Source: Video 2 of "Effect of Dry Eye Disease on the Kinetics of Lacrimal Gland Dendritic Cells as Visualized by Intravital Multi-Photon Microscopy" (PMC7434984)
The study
The authors set up intravital multiphoton microscopy of the surgically exposed lacrimal gland in living, anaesthetised mice, to study the 3D shape and movement of conventional dendritic cells in a desiccating-stress model of dry eye disease (low humidity, high airflow).

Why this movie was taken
It is the 2-week dry eye condition; companion movies show a naïve mouse and a 4-week mouse. The mouse is a female CD11c-YFP × Thy1-YFP transgenic. Yellow is YFP, described in the caption as expressed by dendritic cells; the Thy1 transgene can also label neurons. Blue is second harmonic signal from collagen. The faint grey signal is not explained. A title card precedes a single panel. Stacks of 3 µm optical sections were taken every 30–60 s with a 20x objective, the gland kept at about 36–37°C. The printed clock ends at 0:47:10 (apparently h:min:s), above it a colour bar labelled Time, not explained. Scale bar 50 µm.

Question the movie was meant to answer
What shapes do the YFP-positive cells have in the gland after 2 weeks of desiccating stress, and how, if at all, do they move?

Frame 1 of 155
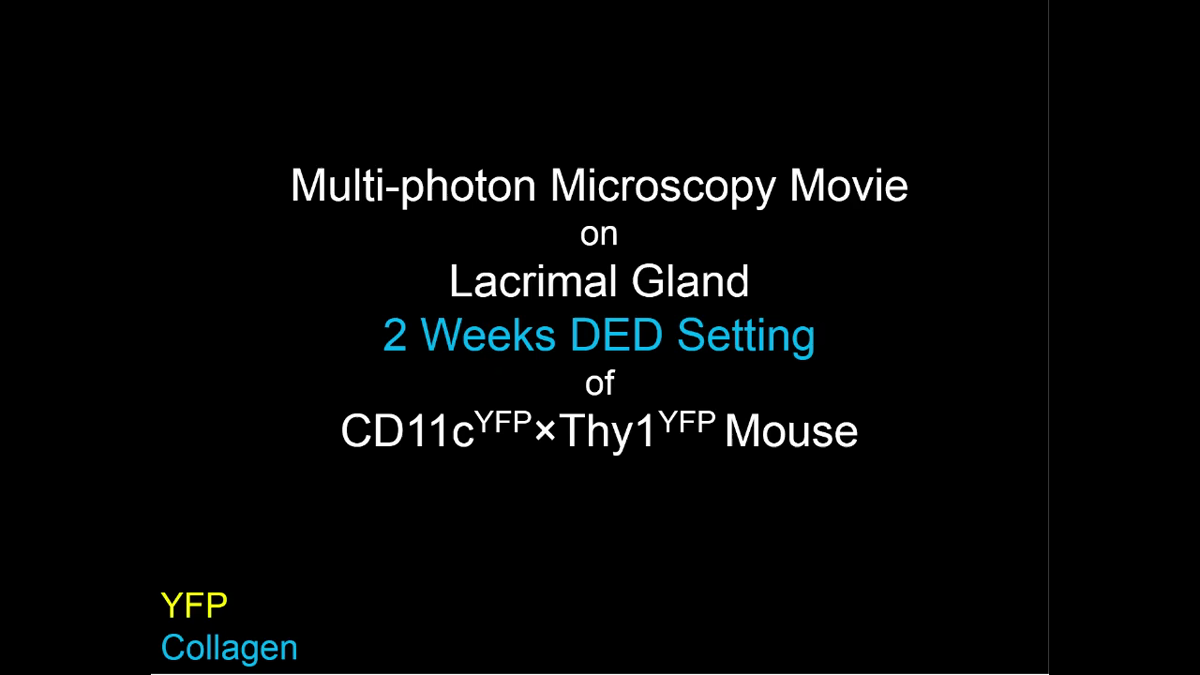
The lacrimal gland makes the watery part of the tear film: acini of secretory epithelial cells, squeezed by myoepithelial cells and driven by autonomic nerves, empty into ducts, and a collagen-bearing stroma between the lobules carries vessels, nerves and resident immune cells. Among those are conventional dendritic cells, which sample antigen with their processes and, once activated, can leave through lymphatics to prime T cells. How much they move depends on the tissue. In mouse skin, epidermal Langerhans cells stay put, whereas dermal dendritic cells crawl at about 4 µm/min at rest and largely stop soon after an endotoxin challenge [PMC2583051]; in the cornea, desiccating stress makes dendritic cells rounder and faster [PMC7227427]. Neither stillness nor crawling therefore reads directly as rest or inflammation.

Dry air and airflow stress the ocular surface, and the gland is probably drawn in through reflex nerve drive and spreading inflammation. The movie asks what shapes the YFP-positive cells take after two weeks of this and whether they move. CD11c-YFP marks mainly dendritic cells, though some gland macrophages express CD11c, as in the salivary gland [PMC8766464], and Thy1-YFP can label nerve fibres in the same channel, so shape and motility must help separate them. Second harmonic signal from collagen gives a tissue reference for judging true migration against drift.

No tissue is visible yet: the title card establishes only the two-week dry eye condition and the genotype, so the cells' state remains unknown.

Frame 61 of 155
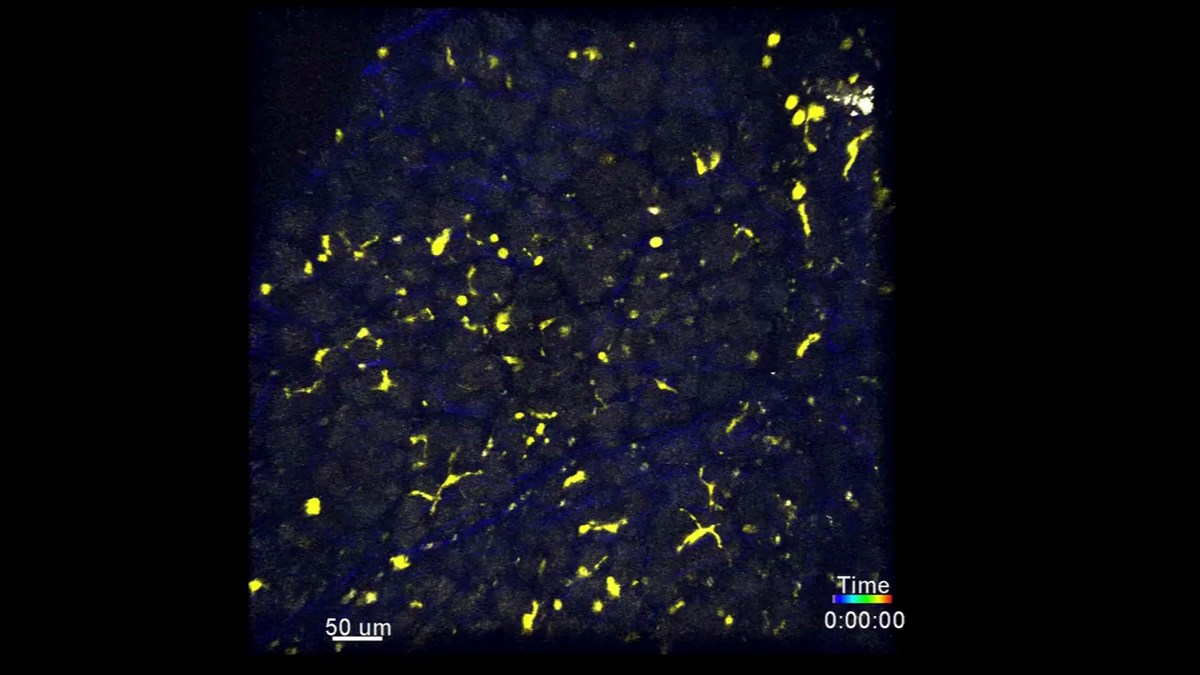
After two weeks of desiccating stress, the gland holds a mixed population of YFP-positive cells scattered through its tissue, and the clock reads zero, so this is the baseline. Some cells are compact and round, roughly 10 to 15 µm across; others are elongated with one or two processes, and a few spread several branched arms over about 50 to 75 µm. The faint rounded profiles behind them are probably acini, and many branched or curved cells seem to lie along their borders, where dendritic cells could sample what passes between the secretory epithelium and the stroma. Thin collagen strands mark what are likely septa.

The round cells could be recent arrivals or cells that have retracted their dendrites; some may be cut or foreshortened in depth. No long continuous fibre suggests a nerve, so most of this signal is probably cellular, though short segments remain ambiguous. The dense, very bright cluster beside one group of cells is unexplained. Shape alone does not show who is migrating.

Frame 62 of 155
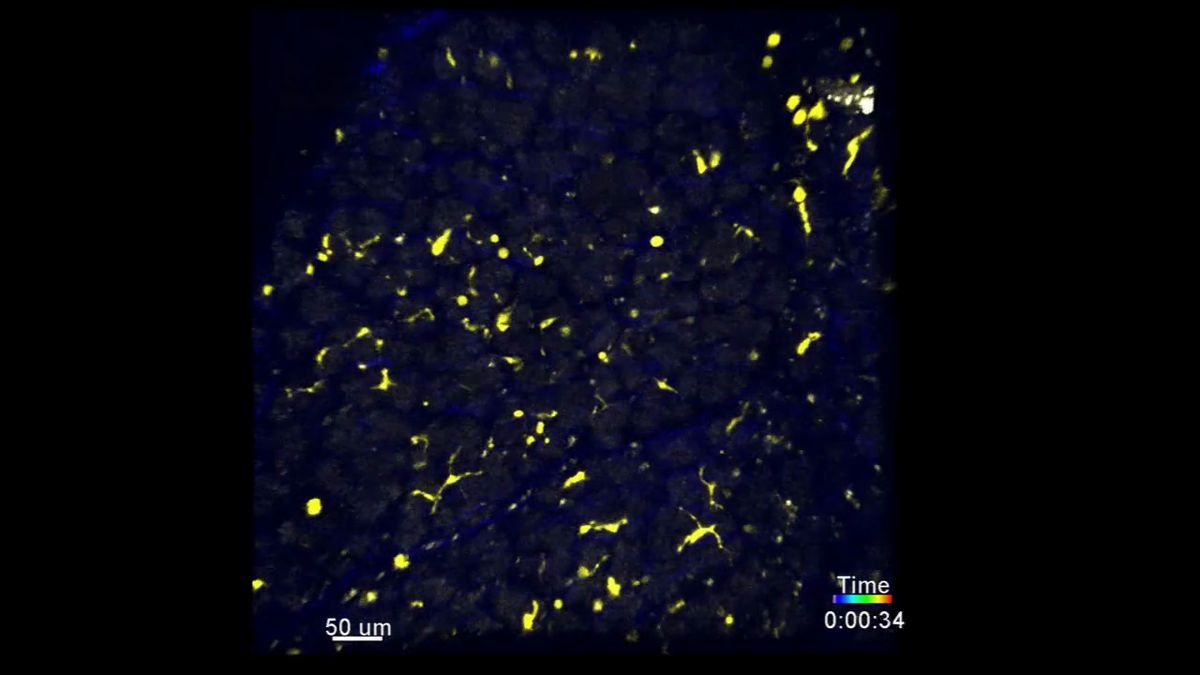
Over these first 34 seconds the YFP-positive cells essentially hold their places and shapes. The large branched cells keep the same arms, and the round cells stay round and at nearly the same spacing, with no clear sign of processes being extended or withdrawn. Many cells shift together by only a micron or two, which fits slight tissue motion better than crawling. This does not show that the cells are sessile: in other tissues, dendritic cells moving at a few microns per minute would cover about the same distance in this time.

Near the bright cluster, one cell looks more triangular, and a round body now seems to touch the beaded, elongated segment beside it. Either could be an early shape change or a difference in sampling between stacks; the pair may be one cell with a process or two neighbours. The acinar outlines are clearer, and several curved cells follow their borders, supporting a position between acini.

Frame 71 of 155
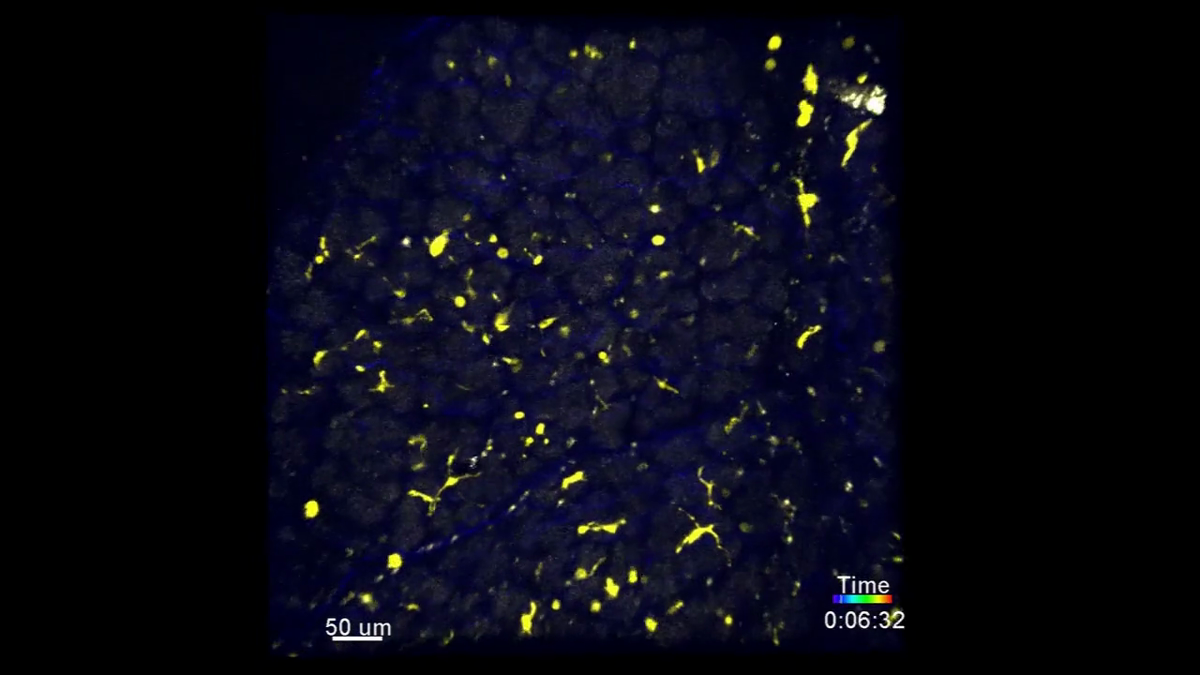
A minority of YFP-positive cells is now clearly remodelling and moving, while about three in four hold within some 3 µm of the tissue. Beside the bright cluster, two round cells close up into a bilobed body, either touching or overlapping in depth. Their triangular neighbour loses its trailing process, becomes spiky and, if followed correctly, moves about 30 µm away in six minutes, roughly 5 µm/min. The separate round pair nearby barely shifts, so tissue drift cannot explain this. Actin-driven protrusion with rear retraction is the likely mechanism, but the cue is unknown.

The round body that met the beaded segment glides about 10 µm along it, uncovering the segment's far end, then bulges out to one side. This fits a crawling cell crossing a stationary one better than a single cell repolarising, although they still overlap.

Movement is not confined to the cluster. Among acini on the far side of the field, a speck of YFP signal fills out into a full-sized cell that edges away from its starting point, probably rising from another depth; a second, dim body brightens and shifts at the field's border. The large branched cells keep their arms and positions between acini, as probing residents might. Roundness alone does not predict movement, since many round cells stay still.

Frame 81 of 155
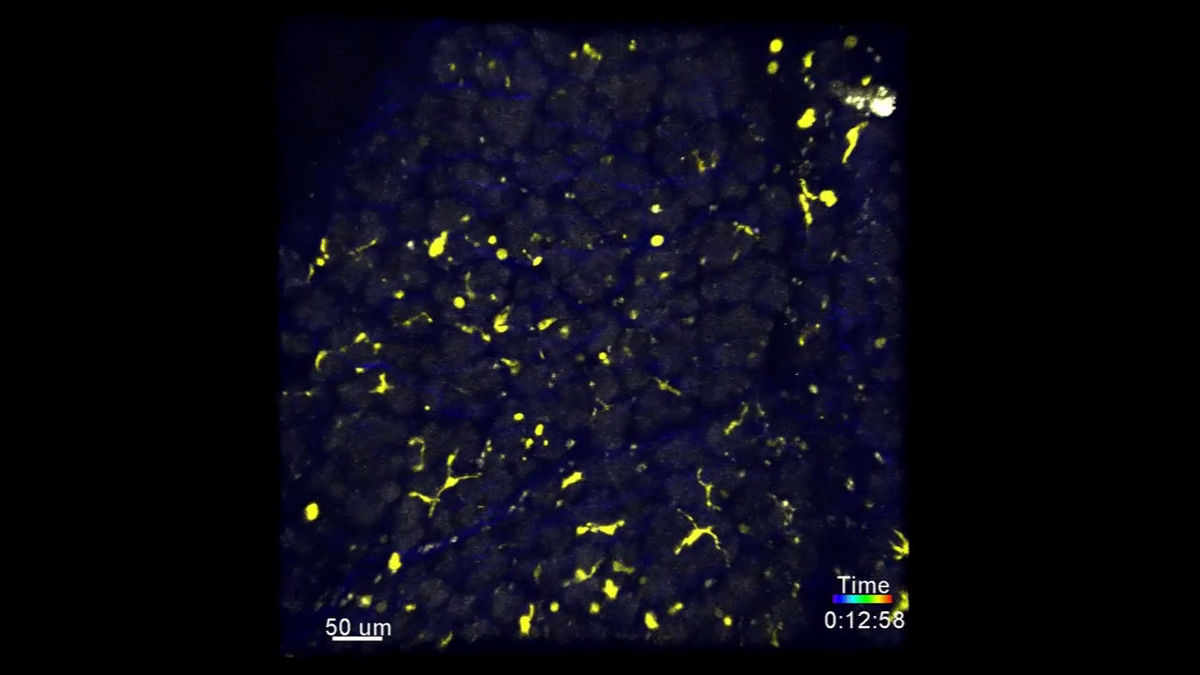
The round body on the beaded segment now crawls away from it. It moves sideways by roughly 20 µm in six and a half minutes, about 3 µm/min, while the beaded segment stays in place. A thin strand still joins them: probably a trailing tail that has yet to detach, though one cell shifting its body along a process remains possible. Actomyosin contraction at the rear could drive retraction of such a tail.

The spiky cell appears to travel some 20 µm further from the bilobed body and looks smaller, perhaps because it is changing depth. It uncovers small bright granules that lay there before it arrived, so they are not pieces it has shed. The bilobed body becomes more compact; overlap or rounding could explain this.

Far from the cluster, the cell that filled out among the acini also crawls, about 15 µm in the same time (2–2.5 µm/min), and loosens into an irregular, dimmer shape. Crawling is thus going on in at least two separated places, which argues against a cue found only at the cluster.

An elongated cell farther along the cluster's side fades along its middle without clear travel, probably slipping out of the imaged depth rather than dying. The large branched cells still keep their arms, so migration remains a minority behaviour.

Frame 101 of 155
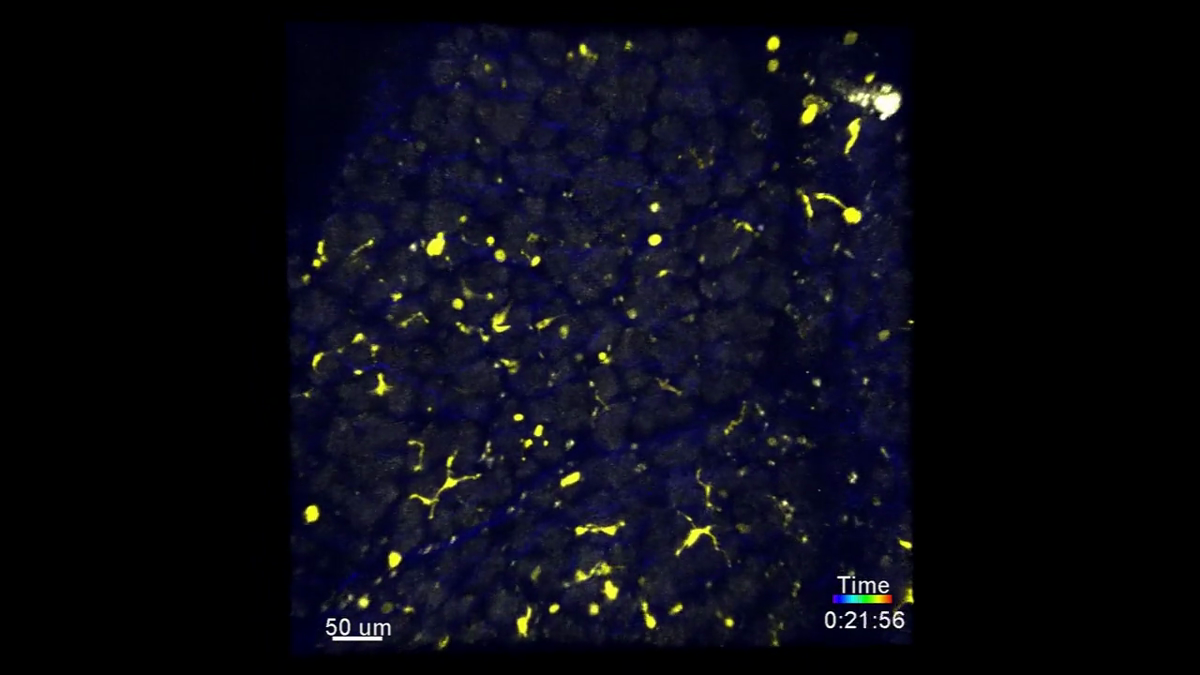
The cell leaving the beaded segment now shows the front-to-rear polarity of a crawling leukocyte. Its compact body advances about 30 µm in nine minutes, roughly 3.5 µm/min, slowing in the last minute or two, while the thin strand behind it becomes a thicker, curved tail some 35 µm long. By the end, a gap separates that tail from the beaded segment, favouring two cells over one cell shifting its body along a process. The body probably advances faster than the rear lets go, so actomyosin contraction and loss of adhesion may be limiting. The beaded segment also shortens, by retraction or by part of it leaving the imaged depth.

The second crawler, among acini far from the cluster, covers a further 15–20 µm at about 2–2.5 µm/min. It comes to overlap the process of a stationary elongated cell and stops there. Contact that holds it is possible, but so is chance overlap in depth.

The spiky cell disappears, probably into another depth, though fragmentation cannot be excluded. A dim, hollow profile appears beside the formerly bilobed body, now a single oval; whether it is an arriving cell is unclear. The elongated cell under the bright cluster shortens slightly without travelling. Branched cells between acini and most round cells stay put.

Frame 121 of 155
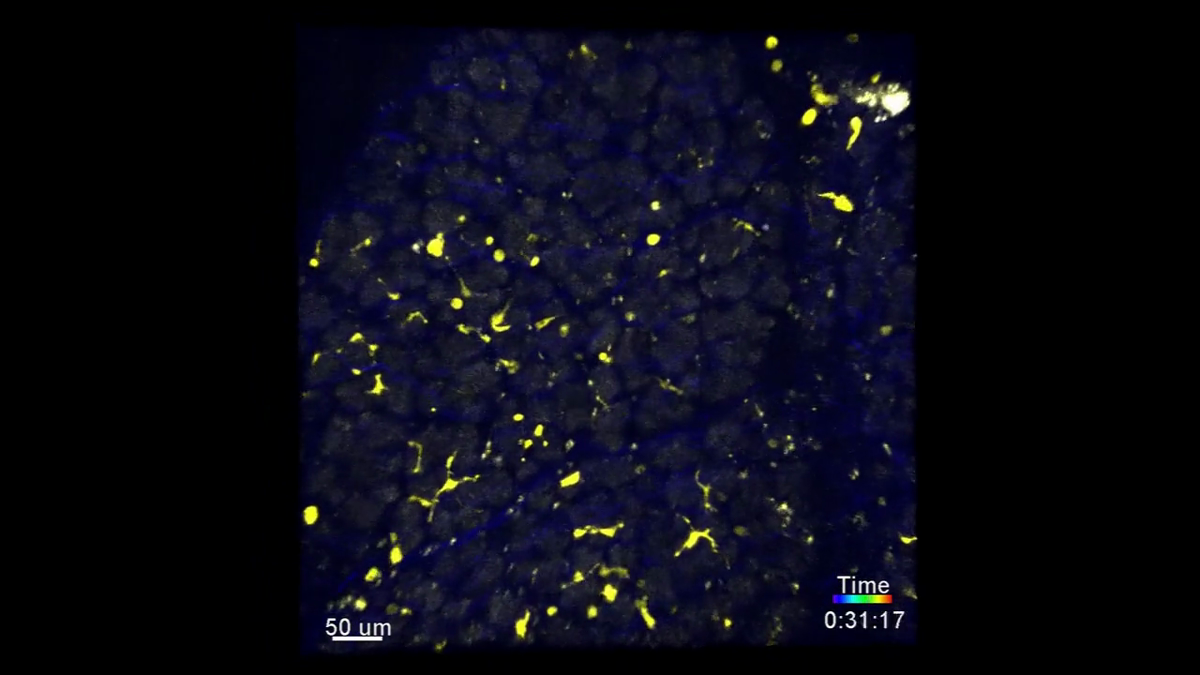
The crawling cell beside the beaded segment stalls and pulls in on itself, so its forward run has ended. For the first few minutes its body holds position while changing outline. It then becomes lobed, its tail shortens and thickens, and the body moves back roughly 15 µm toward the tail, whose tip shifts little overall. Actomyosin contraction against a rear that grips better than the front could do this, and probing or a change of direction fits as well as migration. The beaded segment fades to a trace without moving, probably leaving the imaged depth, so its separation from this cell cannot be tested further.

As this cell stops, another begins. From about 28 min a round cell on a collagen strand, still since the start, stretches and pushes out a protrusion toward a large branched cell while its body stays in place: polarisation before travel. Beside it, a new round cell fills in from a speck within about five minutes, most likely rising from another depth.

The dim, hollow profile beside the oval body fills in, changes shape and ends as a curved cell with a visible gap from its neighbour, supporting a second cell entering this depth. The second crawler stays beside its elongated neighbour and extends a process back the way it came. The cell beneath the bright cluster becomes club-shaped without travelling. Most other cells stay put.

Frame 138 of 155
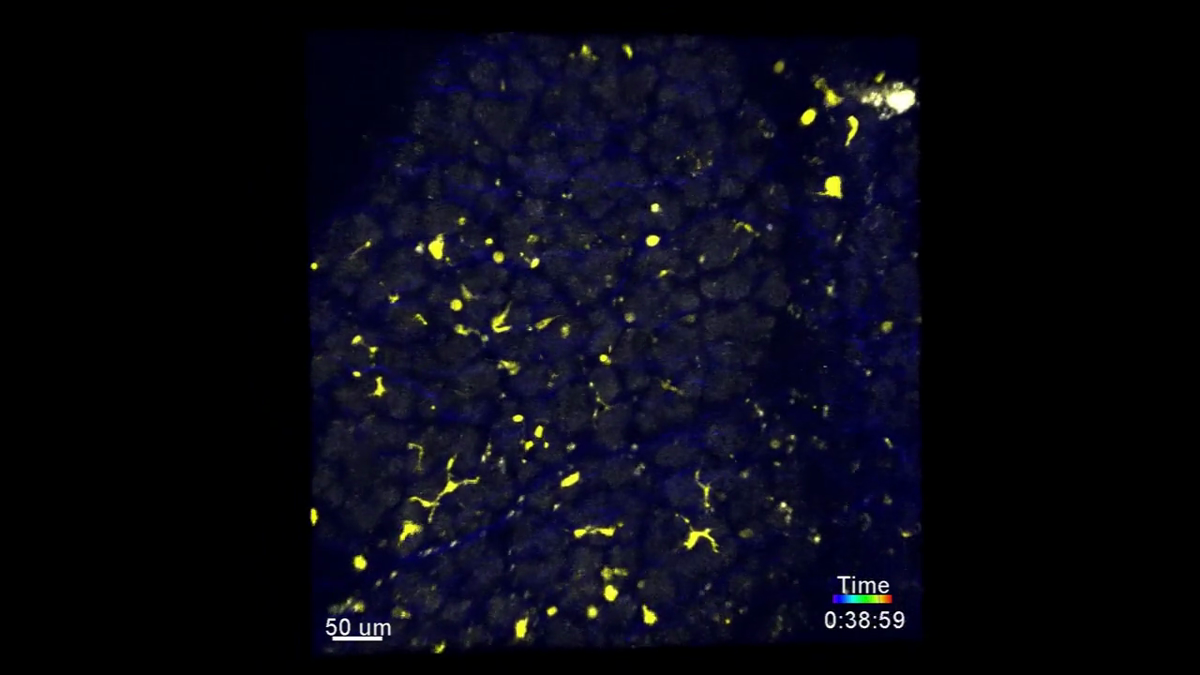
The round cell on the collagen strand turns its polarity into migration. Its body stays put for the first minute or two, then follows its protrusion; the cell broadens at its leading side, tapers behind and moves about 30 µm in under eight minutes (roughly 4 µm/min overall). This sequence fits actin protrusion ahead and actomyosin retraction behind. It heads off the strand, between acini, toward a large branched cell, but contact is not clear. Its rounder neighbour shifts later, some 15–20 µm in a different direction. With the branched cell holding its arms and place, drift cannot explain these divergent paths, and a single shared attractant seems less likely.

The formerly stalled crawler draws in its tail as it moves about 20 µm toward the cluster, ending compact with a short side spike, consistent with repolarising after its pause. The curved cell near the oval body stretches into a process-bearing shape.

Other losses look different. One of the separate round pair near the cluster, and the elongated cell that the second crawler had met, fade without travelling, which suggests a slow shift of the imaged depth rather than migration. The second crawler itself stays where it stopped. Most other cells stay put.

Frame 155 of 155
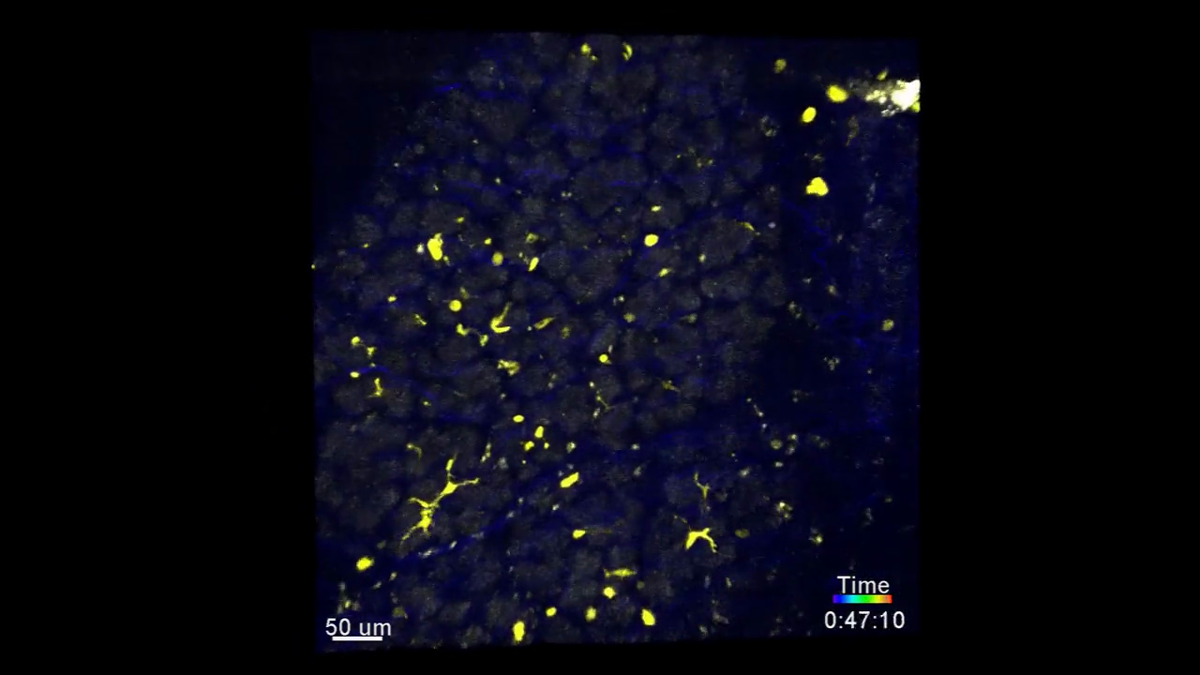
The cell that left the collagen strand closes in on the large branched cell between the acini. It advances only about 18 µm in eight minutes (roughly 2 µm/min), slower than before, and from about 43 min no gap shows between them. They may be touching, perhaps exchanging signals, or only overlapping in depth; the branched cell's main arms hold. The arriving cell draws out a thin tail, pulls it in, then ends with several short arms and a longer rear process, so a cell that began round becomes branched. Its round neighbour wanders about 10 µm and comes back, with little net progress.

The crawler near the cluster turns away again, cycling through lobed and oval shapes for only about 15 µm net. Such amoeboid, actomyosin-driven reshaping fits local searching better than steady attraction to the cluster. The curved cell beside the oval body withdraws its process and becomes compact, the opposite change, so branched and rounded forms can be states of one cell.

Elsewhere one stretched cell's long arm dims along its length and the club-shaped cell fades in place, losses that fit depth drift better than retraction. Over 47 minutes, then, a motile minority moves intermittently among mostly stationary cells.

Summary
The lacrimal gland's acini secrete the watery tear fluid, and the stroma around them houses dendritic cells that can sample antigen and, when activated, migrate. After two weeks of desiccating stress, YFP-positive cells ranged from round to elongated to widely branched, many along acinar borders (0:00). Little changed by 0:34. By about 6 min, cells near the bright cluster were remodelling, and one apparently travelled at about 5 µm/min. A round body slid along the beaded segment, left it sideways by 12:58 and crawled at 3–3.5 µm/min until about 21 min, trailing a tail, then stalled and pulled back by 31:17. It later moved again, turned, and ended compact and lobed at 47:10. Meanwhile a second cell, among acini far from the cluster, came into view in the first minutes and crawled at 2–2.5 µm/min until it met an elongated cell at about 19 min. From about 28 min a third, on a collagen strand, polarised; from about 33 min it travelled, at first near 4 µm/min and then about 2 µm/min, and reached a large branched cell by about 43 min. Actin protrusion and actomyosin contraction probably drove these changes. Most cells stayed put, though several faded, probably through depth drift.

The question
The movie partly answers it. YFP-positive cells are round (10–15 µm), elongated with one or two processes, or branched with arms spanning about 50–75 µm (frames 61–62). In each interval roughly three in four cells or more hold within about 3 µm, while a minority in at least three separate places crawl intermittently at roughly 2–5 µm/min, changing shape, stalling and turning (frames 71–155). Stationary neighbours show that this is not simply tissue drift. Speeds come from projected images, so movement in depth is missed and some identities are uncertain. The imaged field also slid by several tens of microns relative to the tissue, cutting off cells at one border, and YFP-positive area fell by more than a third, so the late drop in visible cells cannot be read as cells leaving the gland. YFP alone cannot separate dendritic cells from CD11c-expressing macrophages or short Thy1-positive fragments. Nor can this movie alone show that desiccating stress caused these shapes or movements: the companion movies of a naïve and a four-week gland also contain branched and mostly stationary cells, so cause needs quantified comparison across animals. In the cornea, the same kind of stress makes dendritic cells rounder and faster [PMC7227427].

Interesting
First, crawling was scattered and started at different times: in an acinus-poor strip near the cluster, among acini, and beside a collagen strand. That argues against one shared attractant and fits local cues or independent search; in mouse skin, resting dermal dendritic cells crawl at similar speeds and need Gαi-coupled receptor signals to get anywhere [PMC2583051]. Confidence is moderate, with few tracks; 3D tracking with receptor blockade would test it.

Second, shape changed both ways. The cell from the collagen strand went from round to tailed to branched between about 28 and 47 min, while one near the oval body went from curved to process-bearing to compact, and the main crawler lost its tail. Round and branched forms may be interchangeable states. Confidence is moderate to high for the collagen-strand cell, which can be followed throughout, and lower for the curved cell, which entered from another depth. Photoconverting single cells and following them, with actin or myosin inhibition, would test it.

Third, two crawlers slowed or stopped where they met a stationary process-bearing cell. This could be signalling contact, but chance or overlap in depth is equally possible; confidence is low. Finer optical sections and contact times compared with randomised tracks would help.

